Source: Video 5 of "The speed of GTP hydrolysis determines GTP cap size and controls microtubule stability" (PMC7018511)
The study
The authors purify recombinant human α/β-tubulin, wildtype or with the catalytic glutamate 254 of α-tubulin mutated, and film microtubules assembling in vitro to ask how GTP hydrolysis relates to microtubule behaviour and to binding of EB (End Binding) proteins. There are no cells.

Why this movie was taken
It shows the E254D mutant, in which glutamate 254 is replaced by the chemically similar but shorter aspartate, a change designed to alter the GTP hydrolysis rate. The chamber holds 12 µM E254D tubulin and 20 nM human mGFP-EB3 with GTP at 30°C, and stable microtubule seeds fixed to the glass. Magenta is label-free microtubules seen by interferometric scattering (iSCAT); green is mGFP-EB3 seen by TIRF fluorescence, recorded simultaneously. Single merged panel. The printed clock (min:s) runs from 01:00 to 09:00 over 98 frames, so about 5 s per frame if evenly spaced. Scale bar 5 µm.

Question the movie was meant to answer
How do microtubules made of E254D tubulin behave over time, and where along them, and how much, does EB3 bind?

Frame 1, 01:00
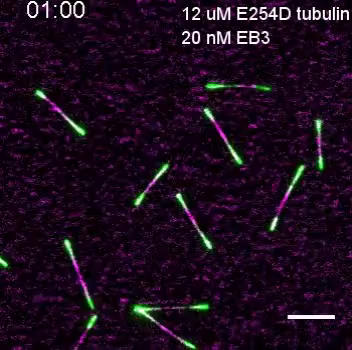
Human α/β-tubulin dimers are adding to the ends of stable seeds fixed to the glass. Each dimer arrives with GTP on its β-subunit, and once the next dimer docks, that dimer's α-tubulin glutamate 254 helps hydrolyse the GTP. In wildtype microtubules hydrolysis lags behind assembly, so a stabilising cap sits on an ageing GDP lattice, and its loss triggers catastrophe, the switch to shrinkage. EB proteins normally concentrate near growing ends, in a region that decays as the lattice matures. Replacing glutamate with the shorter aspartate tests how hydrolysis controls both cap and EB binding.

One minute in, the seeds have apparently already elongated from both ends: about ten filaments, mostly 5–8 µm long, carry mGFP-EB3 at each visible end, flanking a middle seen mainly by label-free scattering. That middle is probably the seed, which EB3 binds weakly, and the flanks new E254D lattice. The EB3 zones span roughly 1–3 µm and are often longer at one end, probably the faster-growing plus end. EB3 appears to cover most of each short extension, so a still frame cannot distinguish a comet that will follow the tip from binding that persists along older lattice.

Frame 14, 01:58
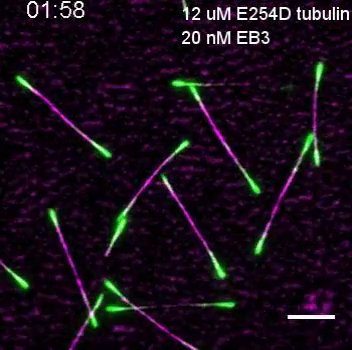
E254D tubulin keeps assembling at both ends, and EB3 moves with the growing tips as a comet, which settles what the still frame left open. Filaments that can be followed end to end roughly double, from about 6 to 12–13 µm; typical ends gain about 2.5 and 3.5 µm in the minute, and none visibly undergoes catastrophe. Lattice that carried bright EB3 at 01:00 now carries little, so the EB3-poor middle is no longer just seed but includes aged E254D lattice. Comets of about 2–3 µm at this speed imply that a patch of lattice holds EB3 for roughly 45 s. In the companion wildtype movie at the same concentrations comets are only about 0.7 µm, so the mutant probably hydrolyses GTP slowly but still matures.

One filament apparently extends only at one end, but its total gain matches its neighbours', so it probably slid on a loose attachment. Another has an end whose EB3 dims as it moves steadily outward, beyond the lattice that scattering still shows; this end is probably growing while rising off the glass. An EB3-bright microtubule also swings into view from 01:02, settles on the glass and elongates.

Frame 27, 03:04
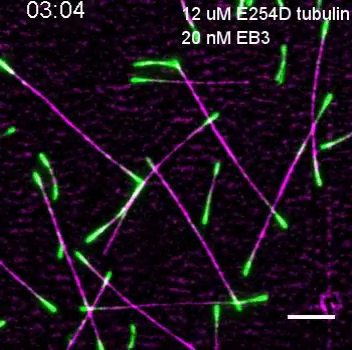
E254D tubulin now nucleates repeatedly as well as elongating. Short microtubules, many bent, land near the glass from about 02:24. Microtubules growing since the start would be as long as their neighbours, so these probably nucleated in solution within the past minute or so. Several arrive EB3-bright almost throughout, then lose EB3 in the middle as both tips extend. That repeats lattice maturation in filaments that probably contain no seed.

The older microtubules keep growing, reaching about 19–21 µm, without visible catastrophe. Fast ends, presumably plus ends, gain roughly 4–5 µm and the opposite ends about 2.5 µm. Comets stay near 2 µm while the EB3-poor lattice lengthens, and a fixed point on the lattice stays EB3-bright for about 35–55 s after a tip passes, so maturation keeps pace with assembly.

Two microtubules add about 4 µm at one end, while the visible opposite end stays still and lacks EB3. In one, faint EB3 kept moving outward beyond that visible end until about 02:28, so the real tip was still growing and has risen out of view. The other, on the filament that settled near 01:30, is bare and still; it may be blocked or also tilted up.

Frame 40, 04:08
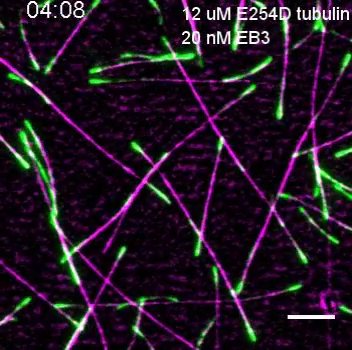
E254D tubulin keeps nucleating, so the field fills with young microtubules while the older ones still elongate steadily. Short, often bent filaments land repeatedly, EB3-bright along much of their length. A filament that had just landed by 03:04 doubles from about 6 to 12–13 µm, its middle losing EB3. One of its ends meets an old microtubule at about 03:18 and then gains well under 1 µm, yet keeps its EB3, so the crossing slows assembly there without stopping it. Microtubules growing since the start reach 24–28 µm, gaining about 3.5–5 µm at fast ends and 2–3 µm at slow ones. Growth has not visibly slowed overall, so the new polymer has not yet noticeably depleted free tubulin, and I see no catastrophe.

Some aged lattice seems to regain EB3, but these stretches appear suddenly and project beyond the older filament, so they are probably young microtubules landing alongside. One such filament lands beside the point where the rising microtubule leaves view and grows both ways, so it is not that tip returning. The settled filament's bare end has not moved. It fits EB3 marking fresh lattice, but only if that end is a true tip at the glass.

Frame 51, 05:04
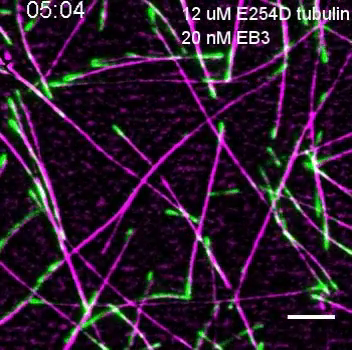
E254D tubulin keeps assembling at nearly the same pace, so nucleation has still not noticeably depleted the tubulin pool. Fast ends gain about 3.5–4.5 µm and slow ends 2–3 µm, and the longest microtubules reach roughly 35 µm. EB3 comets stay near 2 µm, so most of this lattice has matured and lost EB3, yet I see no catastrophe.

The young microtubule end that had slowed against an old one now gets past it. From about 04:34 it pushes beyond the crossing and speeds up from about 0.5 to 2 µm/min, with EB3 on the new stretch. It carried EB3 all the while it was held back, so this is slow growth released from an obstacle, not a bare end restarting. The settled filament's bare end remains still.

New EB3-bright filaments keep landing. Two opposing tips meet and overlap without visibly shrinking. One old microtubule shows short gaps near crossings, from breakage or from segments lifting out of scattering contrast. Neither side rapidly retracts, so this is not clear depolymerisation.

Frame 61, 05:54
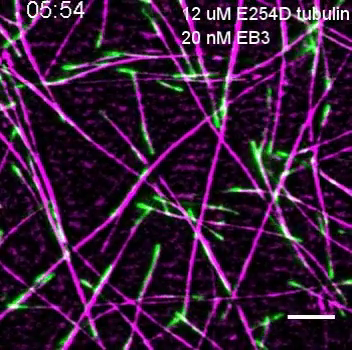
E254D tubulin keeps assembling and nucleating at almost undiminished rates. In 50 s, followable fast ends gain about 3–4 µm and a slow end about 1.7 µm. A filament that landed by about 05:18 lengthens from roughly 5 to 8–9 µm, with EB3 at both tips and an ageing middle. Lattice maturation also shows in place: curved stretches coated with EB3 at 05:04 still lie there but have lost most of it, so EB3 loss does not require disassembly.

Crowding now affects some ends. One reaches a crossing microtubule, stops and gradually loses EB3 without retracting, probably because the obstruction stalls addition while its last lattice matures. Another meets a crossing filament, then its outer stretch fades into dashes. It may be tilting upward, since scattering contrast varies with height, but local depolymerisation cannot be excluded. Elsewhere opposing tips pass without visible shrinkage, and I see no clear catastrophe.

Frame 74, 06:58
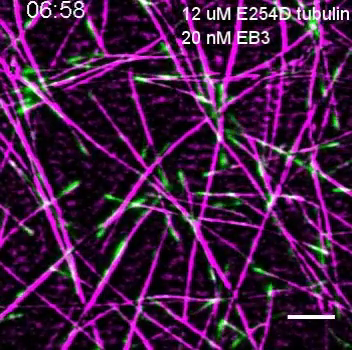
E254D microtubules still grow at nearly the earlier pace, and many ends now get through the crowding. In 64 s, followable fast ends gain about 3.5–5 µm behind EB3 comets still near 2 µm, so tubulin addition and lattice maturation remain in step. One tip meets an old microtubule around 06:14–06:24, then continues past it with EB3; another crosses a pair and emerges several micrometres beyond. Crossings therefore do not necessarily stop assembly. Elsewhere an EB3-bright end at a crossing loses its EB3 and gains no length, as expected if addition stalls while its lattice ages.

EB3 patches also advance along EB3-poor filaments. These are probably tips of second microtubules growing alongside, rather than old lattice regaining EB3.

One old curved microtubule loses sight of a stretch of nearly 4 µm beside a crossing within about 10 s, from 06:18 to 06:28. The whole stretch fades together and bends away at the crossing, while lattice on the far side stays. Depolymerisation from an end should shorten it progressively, so detachment, lifting or breakage fits better. The EB3 at the near edge belongs to a companion tip already advancing along the filament before the loss. I see no unambiguous catastrophe.

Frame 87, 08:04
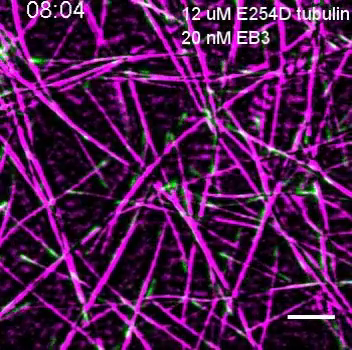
E254D tubulin is still assembling at close to its earlier rate. Over 66 s, followable fast ends add about 3.5–4.5 µm, including a young filament that extends past a bundle and a tip that advances toward the emptier central area. Free tubulin therefore still does not limit growth noticeably.

What changes is EB3: comets have been dimming gradually for some minutes, and now typically look about a quarter fainter than a minute ago although their tips keep advancing. The likeliest reason is 20 nM EB3 being shared among ever more ends. Comets in the companion wildtype movie, where ends stay few, hold their brightness over a similar time, so bleaching alone is less likely if the illumination was alike. Tips riding over other filaments and out of the TIRF field may add to it. A change in hydrolysis is not needed to explain it.

Several old microtubules now have gaps of about 3–4 µm near crossings. One stretch fades to dashes within about 10–20 s, and its flanks then stay largely in place rather than shortening progressively. That fits lattice lifted or bent by neighbours, with scattering contrast lost to height, although breakage remains possible. I see no clear catastrophe.

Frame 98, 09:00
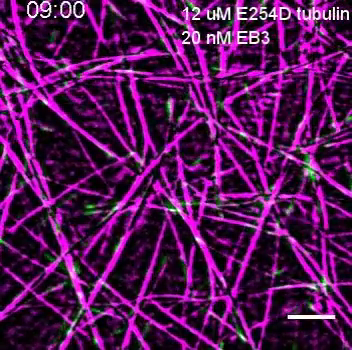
E254D microtubules are still elongating as the movie ends, so neither polymer mass nor crowding has halted assembly. Over 56 s, three EB3-marked tips that can be followed through the tangle advance at roughly 3–4 µm per minute, close to the earlier pace. Another filament gains just over 2 µm until it meets an old microtubule.

EB3 at many tips is fainter again while growth continues, so its brightness is not simply tracking assembly rate. Shared or bleached EB3 and lifted tips remain likely causes.

New gaps open in old microtubules, but several stretches turn dark or striped instead of retracting from an end. Reversed scattering contrast is expected as lattice rises off the glass, which strengthens the lifting explanation, though some breakage remains possible.

Across eight minutes I see sustained growth, EB3 loss from ageing lattice and no clear catastrophe. Slow lattice maturation behind a long protective cap would fit, but this movie does not measure hydrolysis or include wildtype tubulin for comparison.

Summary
Human E254D α/β-tubulin adds GTP-bound dimers to microtubule ends, and the new lattice matures behind them. mGFP-EB3 binds the young lattice and leaves as it ages, so it travels with growing tips as a comet. At 01:00 seeds already carried short, EB3-rich extensions at both ends. By 01:58 the middles had lost EB3 while the tips advanced. Fast ends, presumably plus ends, grew about 3.5–5 µm/min and slow ends 2–3 µm/min, giving microtubules of 19–21 µm at 03:04 and about 35 µm at 05:04. One filament settled at 01:02–01:34, and from about 02:24 many short filaments landed, probably nucleated in solution, and repeated the same EB3 loss. Crossings slowed or stalled some ends (from about 03:18), though others passed through. EB3 comets dimmed gradually, conspicuously by 08:04, yet tips that could be followed kept advancing at 3–4 µm/min to 09:00. Gaps in old microtubules probably reflect lattice lifted off the glass, though breakage remains possible. I saw no clear catastrophe.

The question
The movie answers partly. Behaviour is fairly clear: E254D microtubules grow persistently from both ends without visible catastrophe (01:00–05:04), although crowding could hide shrinkage later. Wildtype microtubules at 12 µM also rarely shrink in the companion movie, so this alone does not show extra stability; at 5 µM, companion movies show wildtype ends collapsing repeatedly where followed E254D ends kept growing. EB3 location is clear: it marks the last 2 µm or so of growing ends, while older lattice carries little (03:04, 05:04). A lattice patch stays EB3-bright for about 35–55 s. Wildtype comets in the companion movie are about 0.7 µm, so the mutant's EB3 zone is roughly three times longer. How much EB3 binds is answered only relatively, because intensities are uncalibrated, the tips saturate the display and they fade late. Hydrolysis is not measured here; slower hydrolysis in E254D is expected, and its extended EB region has been taken to show that EBs recognise the GTP cap (PMC8764682).

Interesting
1. One end almost without EB3 stays still instead of shrinking, from before 03:04 to at least 06:58. Aged E254D lattice may be stable without an EB-binding cap, or this end may be blocked or merely where the filament rises out of view, as happened to another tip. The persistence is clear, the cause uncertain. Imaging filaments in depth, then severing EB3-bearing tips with a laser or washing out tubulin, would test this.

2. Numerous seed-free filaments appear after 02:24, while the wildtype companion movie at the same concentrations gains only a few. Slower hydrolysis might help nuclei survive, perhaps aided by EB3. Nucleation in solution is likely, the mechanism a guess. Seedless assays comparing wildtype and E254D with and without EB3 would separate these.

3. Comets dim while growth continues. EB3 shared among many tips is the likeliest cause, since comets hold their brightness in the sparse wildtype movie; bleaching or lifted tips may contribute. I am confident of the dimming but not its cause. Varying EB3 concentration, illumination and microtubule density would distinguish them.

